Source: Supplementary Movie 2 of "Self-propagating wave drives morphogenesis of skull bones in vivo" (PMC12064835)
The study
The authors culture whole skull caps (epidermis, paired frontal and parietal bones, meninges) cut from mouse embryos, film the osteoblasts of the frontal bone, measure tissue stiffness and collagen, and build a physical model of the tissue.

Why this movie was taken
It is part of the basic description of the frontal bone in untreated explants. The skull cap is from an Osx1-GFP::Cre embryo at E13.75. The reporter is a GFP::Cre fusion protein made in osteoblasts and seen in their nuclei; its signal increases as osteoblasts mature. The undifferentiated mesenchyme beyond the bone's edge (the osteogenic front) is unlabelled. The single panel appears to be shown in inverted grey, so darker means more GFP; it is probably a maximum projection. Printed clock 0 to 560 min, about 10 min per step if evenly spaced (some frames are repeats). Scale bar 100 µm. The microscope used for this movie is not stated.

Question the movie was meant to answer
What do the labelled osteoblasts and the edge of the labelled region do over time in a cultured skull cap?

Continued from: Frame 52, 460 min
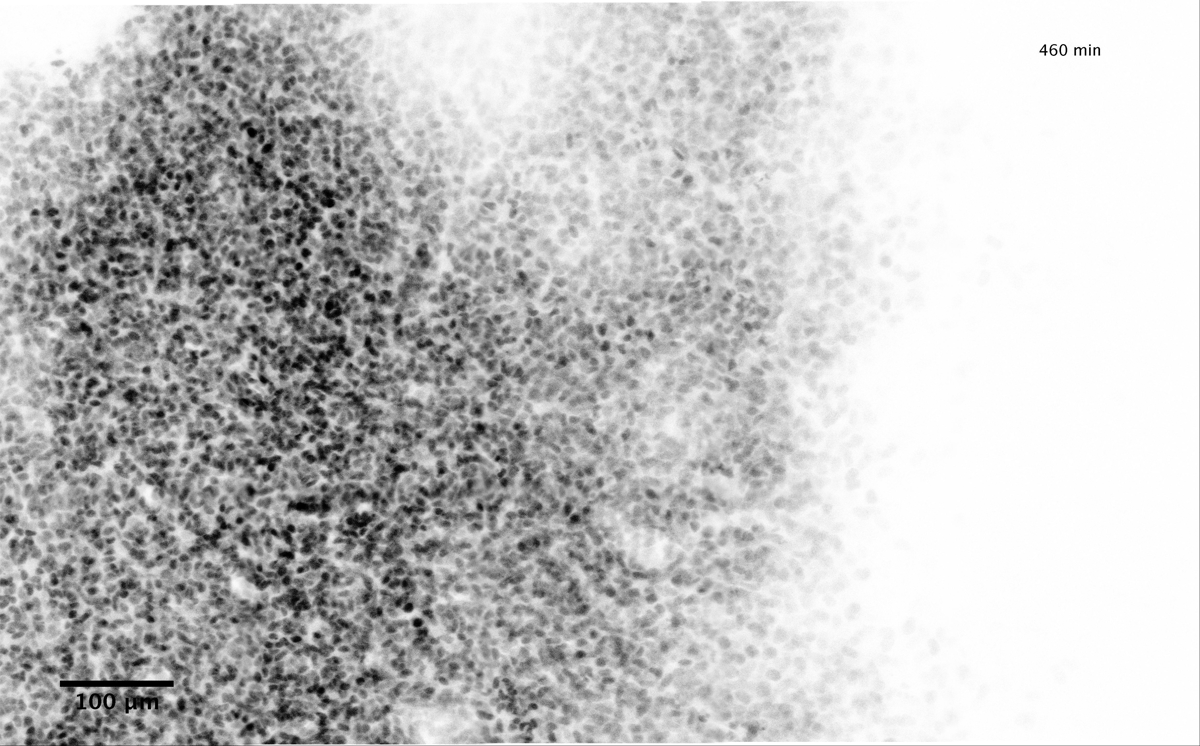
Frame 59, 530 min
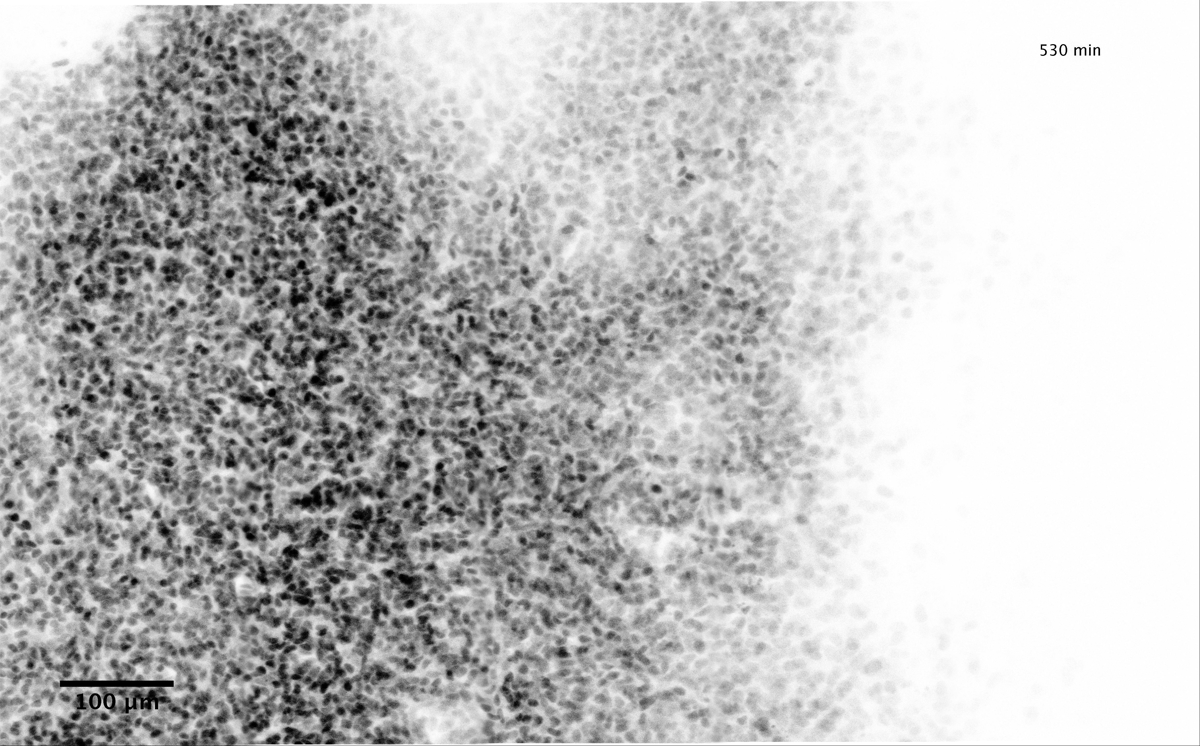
The osteoblast sheet still moves slowly toward the front, and its margin again travels farther than its deep interior. Over 70 minutes, deep osteoblasts in the lower bone move only about 2-4 µm and the forked channel's pocket 2-5 µm, while marginal nuclei move 7-12 µm and the diffuse labelled edge about 13 µm. Weak stretching therefore continues near the front even as the deep bone almost stops.

Deep in the bone, the small gap beside the intensely labelled cluster disappears between about 490 and 520 min, while the cluster persists, longer and more oblique. Osteoblasts probably crowd into this space, since the larger gaps nearby remain visible, although a local depth change could also hide it. A slender space near the pale wedge, seen earlier and then lost, is clear again, so such spaces can come and go without lasting closure.

Osx1-GFP::Cre stays level in the deep lower bone but rises by about 10-20% in many osteoblasts closer to the front. The youngest labelled cells thus appear to keep maturing and narrow the gradient, though thickening of the sheet in projection could also add signal. The two adjacent round nuclei are no longer evident, leaving their fate unresolved.

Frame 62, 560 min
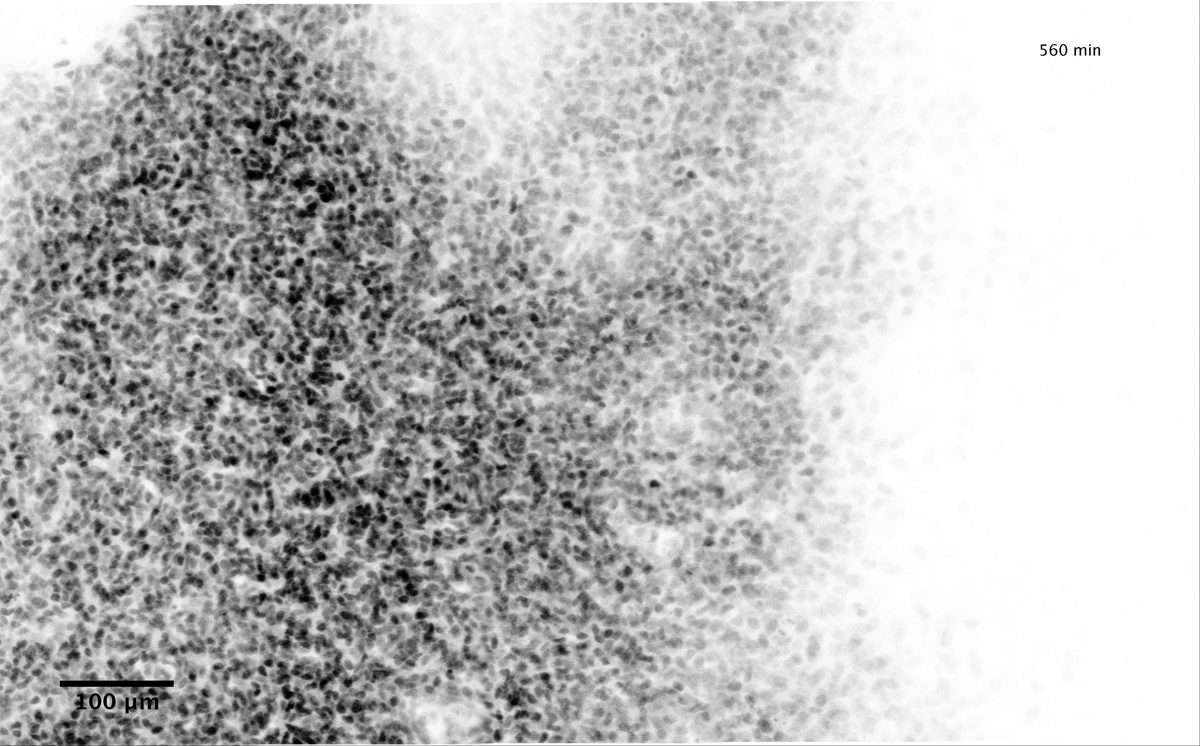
The osteoblast sheet barely moves over these last 30 minutes. Deep osteoblasts, the forked channel's pocket and recognisable nuclei at the margin all stay within about 2 µm along the direction of advance, so tissue displacement toward the front has essentially stopped. The intensely labelled deep cluster holds its place, so its osteoblasts remain packed or overlapping. The slender space near the pale wedge blurs again, making its clarity at 530 min weak evidence that spaces open.

Osx1-GFP::Cre dims by about 4% in the brightest deep regions but not near the front, too small and brief a difference to read as a change in maturation. An isolated intense nucleus beside the pocket persists throughout, longer than metaphase usually lasts, so it may be condensed or simply strongly labelled.

Across the movie, marginal nuclei moved about 100-115 µm outward, fastest between 50 and 120 min, and the labelled edge roughly 120-165 µm. Displacement therefore accounts for about three-quarters of the edge's advance. The remainder fits rising Osx1-GFP::Cre in cells at and just ahead of the margin. Drift and explant spreading could contribute to the shared motion, but the upper bone was stretched and the lower bone compacted, which drift cannot do.

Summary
The frontal bone behaves as a graded osteoblast sheet that moves outward and deforms in culture. Osteoblasts arise from mesenchyme and raise Osx1-GFP::Cre as they mature; here the signal is strongest deep in the bone and fades over roughly 100 µm into unlabelled mesenchyme. The sheet moves fastest between 50 and 120 min (about 18 µm per hour at the margin), slows gradually, and has almost stopped from 530 to 560 min. Marginal nuclei move about 100-115 µm outward, the forked channel about 90-100 µm, the deep lower bone 75-90 µm and the upper deep bone only 10-35 µm. The sheet turns slightly, by about 4°, lengthens outward by about 11% and shortens along the front by about 8%, so its total projected area hardly changes. The lower bone compacts by roughly 5-8%, mostly before 190 min, while parts of the upper bone stretch by about 40% along the direction of advance. Compact bars and separating pairs indicate osteoblast divisions. The signal rises early, drops by a fifth at 250 min almost equally everywhere, as a change in illumination or detection would produce, and then rises again. From 250 min the deep lower bone gains only slightly while many marginal osteoblasts roughly double, consistent with maturation of the youngest cells.

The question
The labelled edge advances roughly 120-165 µm after allowing for overall brightness, and tracked tissue just behind it moves 100-115 µm the same way: compare 0, 190, 460 and 560 min. Displacement therefore explains about three-quarters of the advance, and nearly all of it from 50 to 120 min. Later the edge gains on the nuclei behind it, and about twice as many faint nuclei are detectable ahead of the tracked margin at 560 min as at 250 min. New or rising Osx1 expression at the front is the likeliest addition, though divisions and depth changes could contribute. In another explant of this study (Supplementary Movie 5), faint nuclei likewise become visible ahead of the front. The movie does not show what drives the displacement: division, migration, rearrangement, explant spreading and drift remain possible, and the mesenchyme is invisible. Uniform drift alone cannot stretch one part and compact another. Because the tracked area stays nearly constant, tissue entering from behind, rather than expansion of the filmed patch, supplies most of the advance.

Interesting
1. Osteoblasts seem to divide across the maturation gradient, including at the faint margin (paired figures at 190-200 min). I am confident of division, but not of its contribution, since the projected sheet does not expand overall. Test with phospho-histone H3 or EdU mapping, then block division and measure advance.

2. A pale wedge opens in the upper bone between strongly labelled deep bone and osteoblasts nearer the front (absent at 0 min, clear by 280-320 min), and a seam runs from its tip. Both lie where the sheet is stretched most. The tissue may be thinning or parting there, or sloping out of the sampled depth. Confidence in the coincidence is high, in the cause low. Test with z-stacks, a nuclear stain and laser cuts to measure tension.

3. The GFP-free channels, broad at 0 min, are reduced to pockets by 190-250 min, while the lower bone around them compacts. Osteoblasts may crowd in, or unperfused vessels may collapse. Confidence in narrowing is moderate, since the forked channel's arm fades and returns. Test with an endothelial reporter and membrane label in three-dimensional imaging.

